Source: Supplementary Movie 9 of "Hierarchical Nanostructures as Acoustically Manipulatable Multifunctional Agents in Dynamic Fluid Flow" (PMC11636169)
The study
The authors make microparticles assembled from thin nanosheets and test how they behave in flowing liquids under focused ultrasound (FUS), in tubes, channels and a living mouse.

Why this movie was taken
It is the in vivo test. An anaesthetised 5-week-old female Foxn1nu nude mouse has its hindlimb under a 512-element spherical array that alternates 3 MHz FUS, set to three foci, with 3D optoacoustic imaging (combined rate 20 volumes per second). Zinc oxide particles coated with polydopamine and the near-infrared dye indocyanine green (100 µl, 1.0 mg/ml) are injected into the tail vein. The mouse can be moved on a stage relative to the fixed array. Top panel: xy-plane view of the femoral vein region; bottom: yz-plane view. Brighter colour means more optoacoustic signal, from blood as well as dye-coated particles. Yellow arrows mark blood flow; a printed label gives FUS state. Labelled real-time; no clock or scale bar is visible in the frames supplied.

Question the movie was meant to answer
Does the signal in the vessels change with particle injection, FUS state and stage movement, and if so where and how?

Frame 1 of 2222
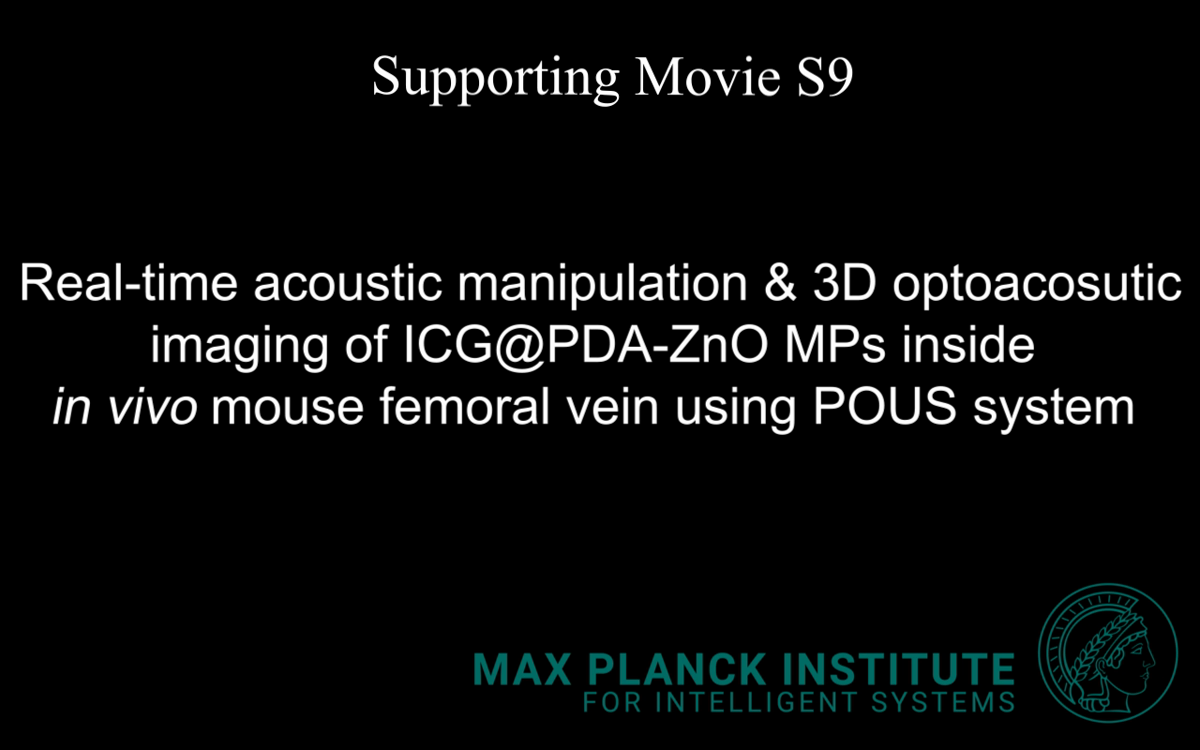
The femoral vein carries deoxygenated blood from the hindlimb back toward the heart, beside the femoral artery that supplies the limb. Haemoglobin in the red cells absorbs the laser pulses, expands slightly with heat and emits ultrasound, so the vessels should give signal even before injection. The dye-coated particles should add to it, because indocyanine green and polydopamine absorb near-infrared light strongly.

Particles entering a tail vein normally travel through the vena cava and right heart, then cross the lung capillaries before the arteries can deliver them to the leg. To reach the femoral vein they must also pass the limb's own microcirculation, and lung trapping or uptake by liver macrophages probably removes many on the way. Dye that comes off the particles could bind plasma albumin and brighten blood by itself.

The experiment asks whether focused ultrasound can hold particles against the drag of venous flow. Local signal that builds up with ultrasound on and washes downstream with it off would support trapping; a general rise would fit circulating particles or dye, and stage movement alone could shift the vessels in view.

For now only a title card is shown, naming the particles and the vein, so the state of flow and the baseline blood signal are still unknown.

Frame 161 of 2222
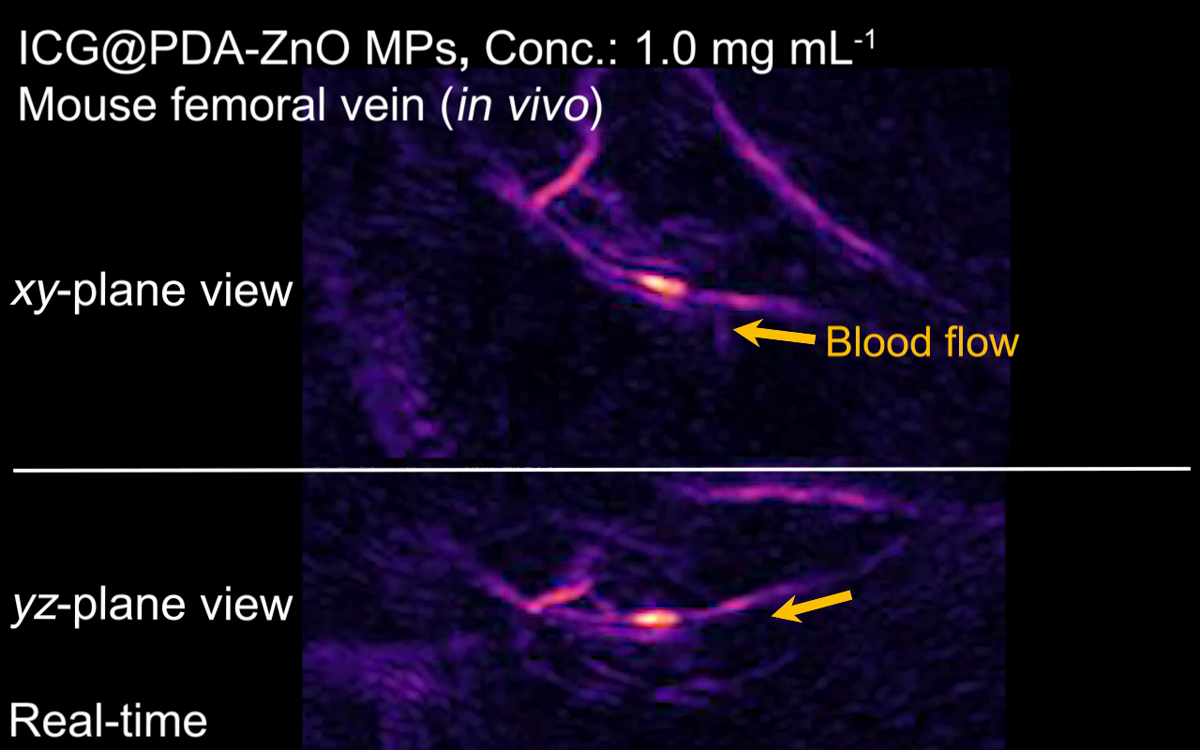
Blood in the limb's vessels now gives the first readable optoacoustic signal. The labelled vein runs as a continuous curved line, and by the flow arrow its blood heads toward a junction where a side vessel, probably a tributary, meets it. A second vessel runs apart from it in both views, and its identity is not given. Haemoglobin alone could outline all of these.

One short stretch of the vein, upstream of the junction, is much brighter than the rest in both planes, so more absorber, or better-detected absorber, sits there. Particles collecting could do this, but so could a wider or more favourably oriented segment, or stronger light and array sensitivity near the focus. No FUS state or injection is marked yet, so this bright stretch cannot be credited to trapping. It is best taken as a reference: whether it persists, grows or moves with the limb will separate these explanations.

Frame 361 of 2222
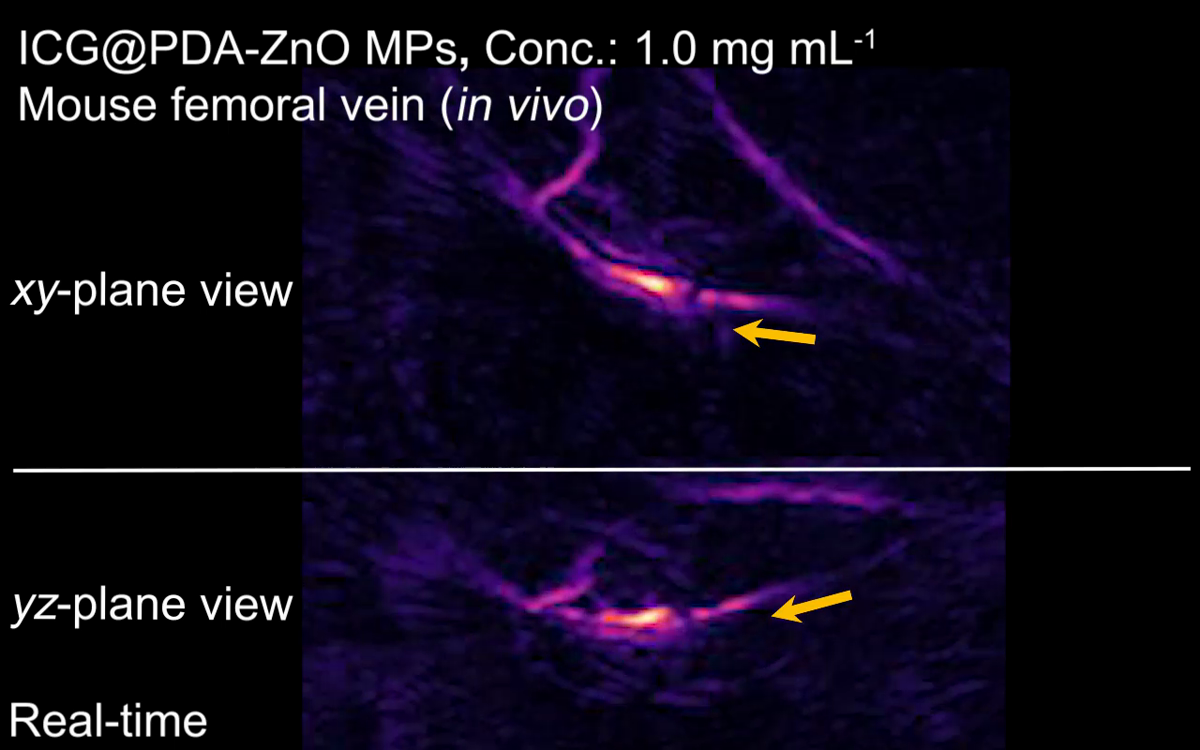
The labelled vein has changed within its bright stretch, while the junction and the second vessel have stayed in place, so limb or stage movement is a poor explanation. A compact point with a ring flashed briefly at the stretch's edge at least twice and vanished almost at once, leaving the vein around it irregular. The brightest part then kept its place while strong signal reached gradually further downstream toward the junction, in both planes. The dim gap just upstream was already there early in the interval, so it is a standing feature rather than fresh loss of absorber or a sign of stopped flow.

The other vessels did not brighten. They look slightly dimmer, but each frame appears scaled to its own brightest point, so small overall changes carry little weight.

No injection is marked yet, so gathering particles are an unlikely cause. Local heating could do this, since warmer blood gives a stronger optoacoustic signal, and ultrasound running before it is labelled is possible. In Movie S8 of the same paper, ultrasound given before any particles left a dim gap at its focus, with the vein beaded beside it. Motion or reconstruction effects also remain possible.

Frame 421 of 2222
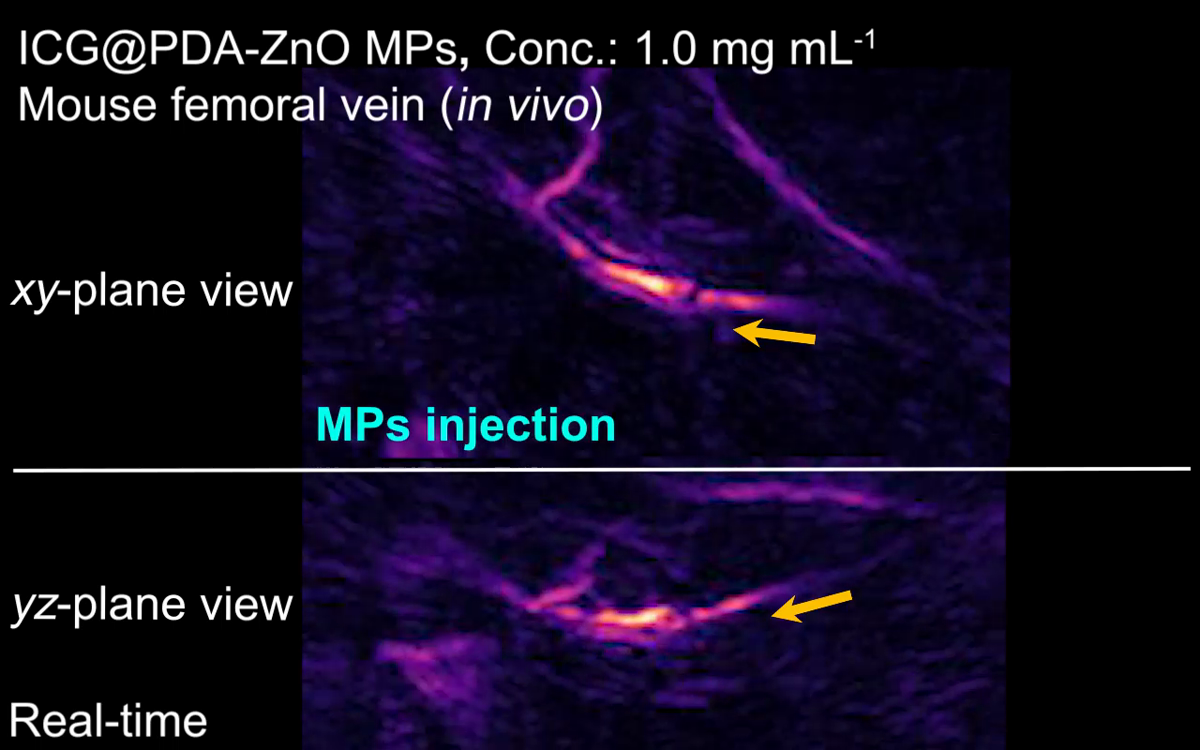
Injection is now marked, and absorber is probably entering blood near the limb. A diffuse patch away from the labelled vein brightens in the yz view, grows quickly, and then reaches the edge of the xy view. It starts slightly before the label, which may lag the actual injection. It brightens at the margin of a region where a fainter patch stood when imaging began and later faded, so an existing vessel or blood-filled tissue, perhaps in the tail, is a better guess than an injection line. It has no vessel outline, so its anatomy stays uncertain.

The femoral vein upstream of the dim gap has become about a fifth brighter in both planes, while the tributary and second vessel have not. This began before the diffuse patch appeared, and a bolus would first have to cross the heart and lungs. It is therefore unlikely to be the injected particles arriving; it fits better with the local change that was already lengthening the bright stretch, such as heating or altered detection.

A bright point at the stretch came and went before the label, so it shows no lasting capture. FUS state remains unlabelled.

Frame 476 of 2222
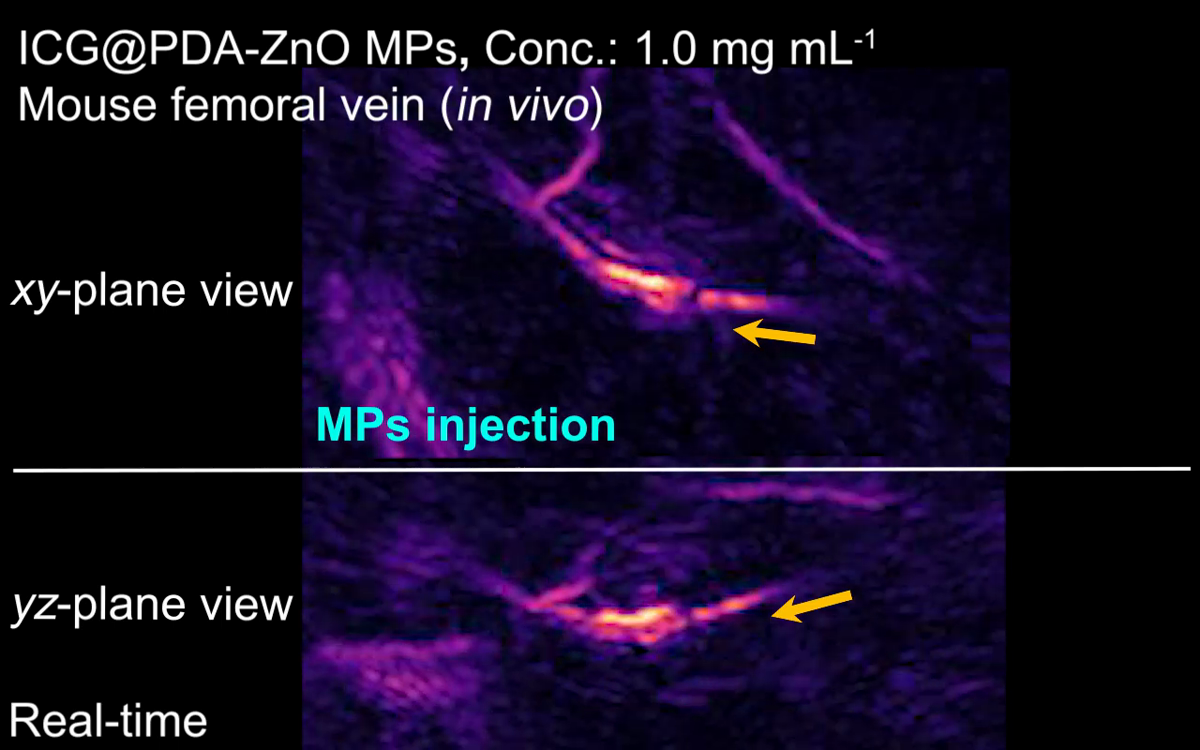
Injected material is probably filling a broad conduit beside the limb. The diffuse signal lengthens into a band within about 30 frames, its front advancing in one direction, roughly toward the side where the femoral vein drains, while it widens in the yz view. It then holds its length and brightness. A moving front fits delivery by flow better than slow diffusion or leakage, and the plateau suggests continued infusion or lingering absorber. The band now fills the outline of the fainter patch seen at the start, so it is probably an existing vascular bed, such as tail or pelvic veins, rather than the injection line. In rats, cells injected into a tail vein can be diverted into venous plexuses of the tail and hindquarters on the way to the lungs [PMC2009345].

The femoral vein has not clearly received the bolus. It brightens only slightly, and the tributary and second vessel hardly change, as expected if most particles must first cross the lungs. Its bright stretch reaches further downstream and now divides into two parts, while extra lumpiness at its upstream end comes and goes. FUS is still unmarked, so nothing here tests trapping.

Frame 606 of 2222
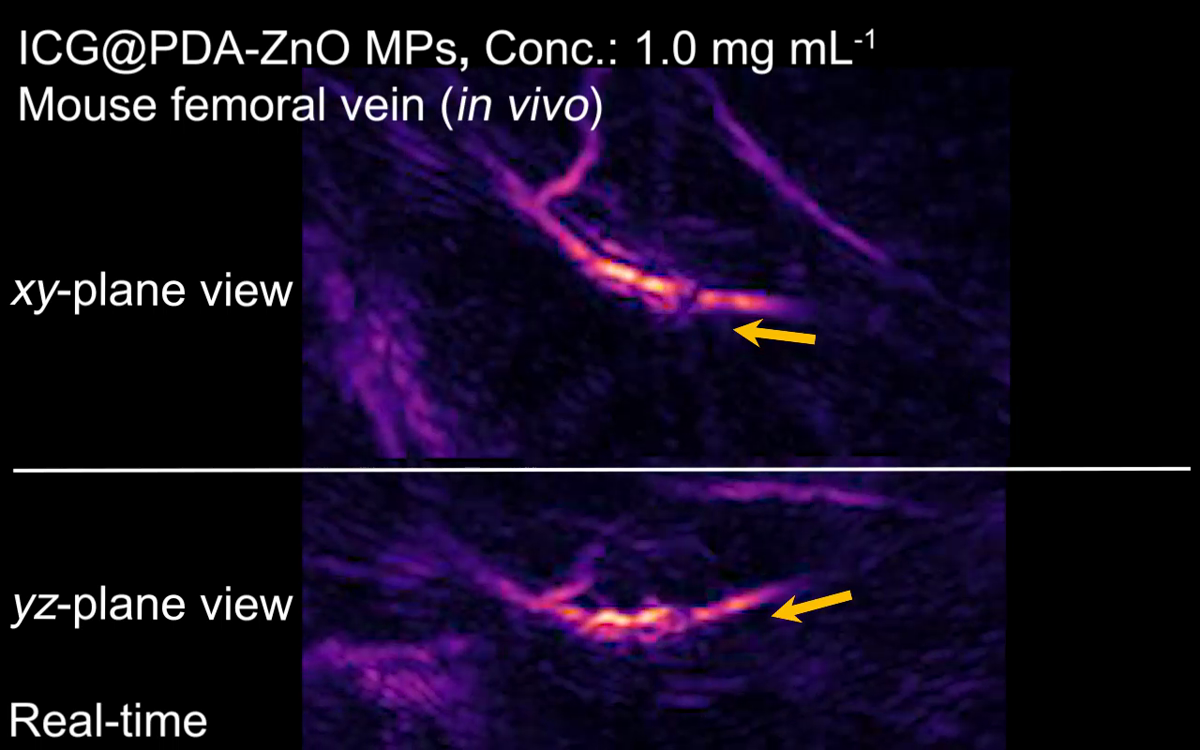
The injected material is probably lingering in the broad conduit beside the limb. The diffuse band outlasts the injection label and only thins and fades slightly, mainly in its yz view. A short bolus in fast-flowing blood should clear quickly, so slow drainage, material sticking to the wall or residue near the injection site would fit better. The label's end need not mark the end of infusion.

The femoral vein may be starting to carry a little more absorber. Its segment downstream of the junction becomes modestly clearer in both planes while the tributary and second vessel do not, so altered detection along this one vein remains possible.

The bright stretch is also being redistributed. Its original brightest part weakens, its downstream part becomes the strongest, and a row of bead-like spots with dim breaks settles into fixed places in both planes, while the limb stays still. Small particle groups could do this, but FUS is still unmarked, and in Movie S8 of the same paper ultrasound alone left a dim gap at its focus and beads beside it before any particles were given. The beads therefore do not yet show trapping.

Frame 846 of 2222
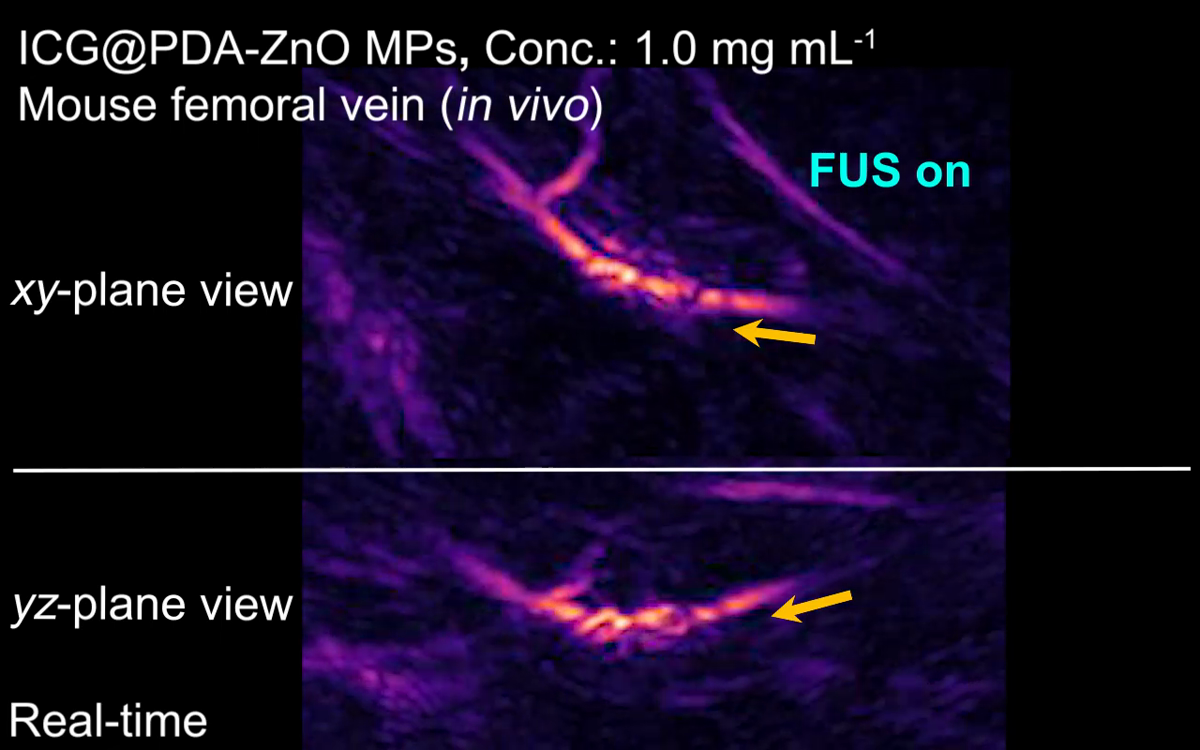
Fixed spots are now strengthening in the femoral vein while focused ultrasound is marked on. One compact spot within the bright stretch stays in place and becomes the brightest point, another just upstream of the gap grows steadily, and the vein toward the junction brightens in beads, in both planes with the limb still. These spots began to form before the label, so their start cannot be tied to it, and the label may lag the ultrasound itself. Particles held by radiation force would fit. So would ultrasound acting on blood alone: in Movie S8 of the same paper, ultrasound before any particles left a dim gap at its focus and beads beside it.

Particles or released dye may also be circulating through the limb. The femoral vein downstream of the junction and, less so, the tributary become clearer, the second vessel hardly changes, and a faint streak, perhaps another small vessel, emerges away from them. The diffuse band fades meanwhile, as expected if its contents drain, and a uniform gain in detection would not dim it. Signal alone cannot separate whole particles from albumin-bound dye, which ultrasound would hardly hold.

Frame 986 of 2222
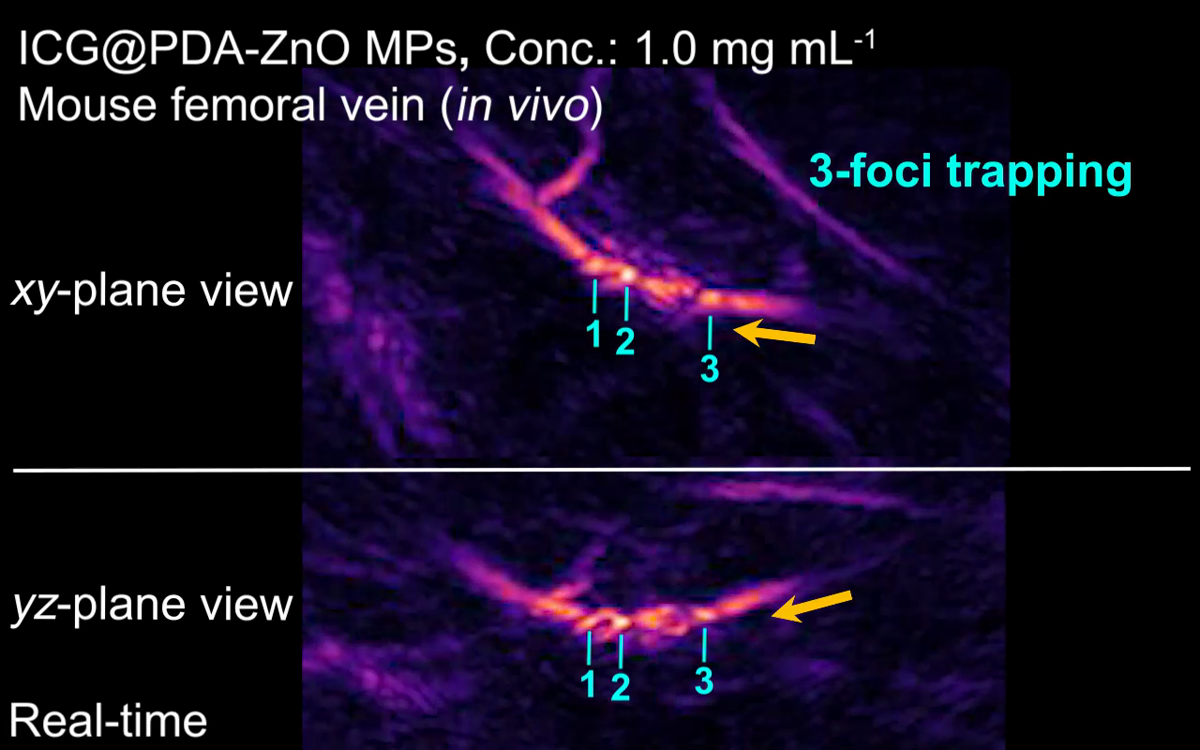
The femoral vein keeps compact spots at separate points, and the authors now mark three of them as trapping foci. They stay in place in both planes. Site 2 is the most distinct, 3 lies just upstream of the gap, and 1 is less clear-cut. They are not newly formed: the spots at 2 and 3 were already present, and only site 3 brightens slightly. The vein between 2 and 3 looks patchier, so signal is redistributed rather than simply raised. Acoustic radiation force, perhaps with streaming, could balance venous drag on particles; albumin-bound dye should not gather this way.

Any capture looks partial: the vein downstream still gives strong signal, as do the tributary and second vessel, so blood and unheld absorber probably keep passing. Site 3 meets the flow first yet is not brightest, so hold or detection may differ between foci.

Focal heating or ultrasound interference could also produce fixed spots. In Movie S8 of the same paper, ultrasound without particles left a dim gap at its focus and beads beside it, so the pattern alone does not prove trapping. Switching ultrasound off and watching for downstream washout would be the stronger test.

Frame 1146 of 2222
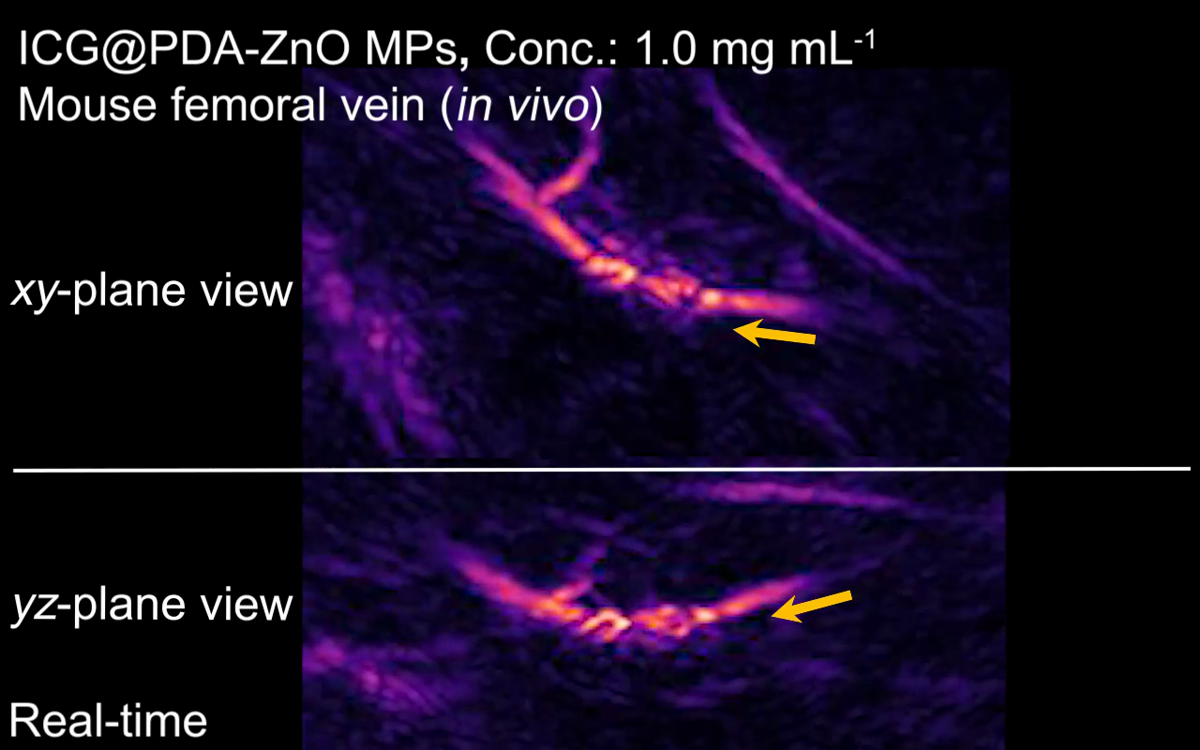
The vein seems to have reached a near-steady state: the spots at the three marked sites persist but do not clearly grow. If these are held particles, capture may be balanced by loss to venous drag, or few new particles may be arriving as lung and liver clear them. A plateau also fits focal heating, which levels off once blood flow carries heat away as fast as it is deposited, or fixed interference, so persistence alone does not prove trapping.

The trapping label and site marks have now gone, but no off state is printed. Site 3 stays compact, while the signal around sites 1 and 2 merges into an irregular clump with a dim gap just upstream, most evident in the yz view. Particles may be shifting between foci, though this is within the stretch's earlier flicker. No bright signal moves downstream, so release is not evident. The downstream vein, tributary and second vessel remain similarly bright, giving no sign that the vein is blocked.

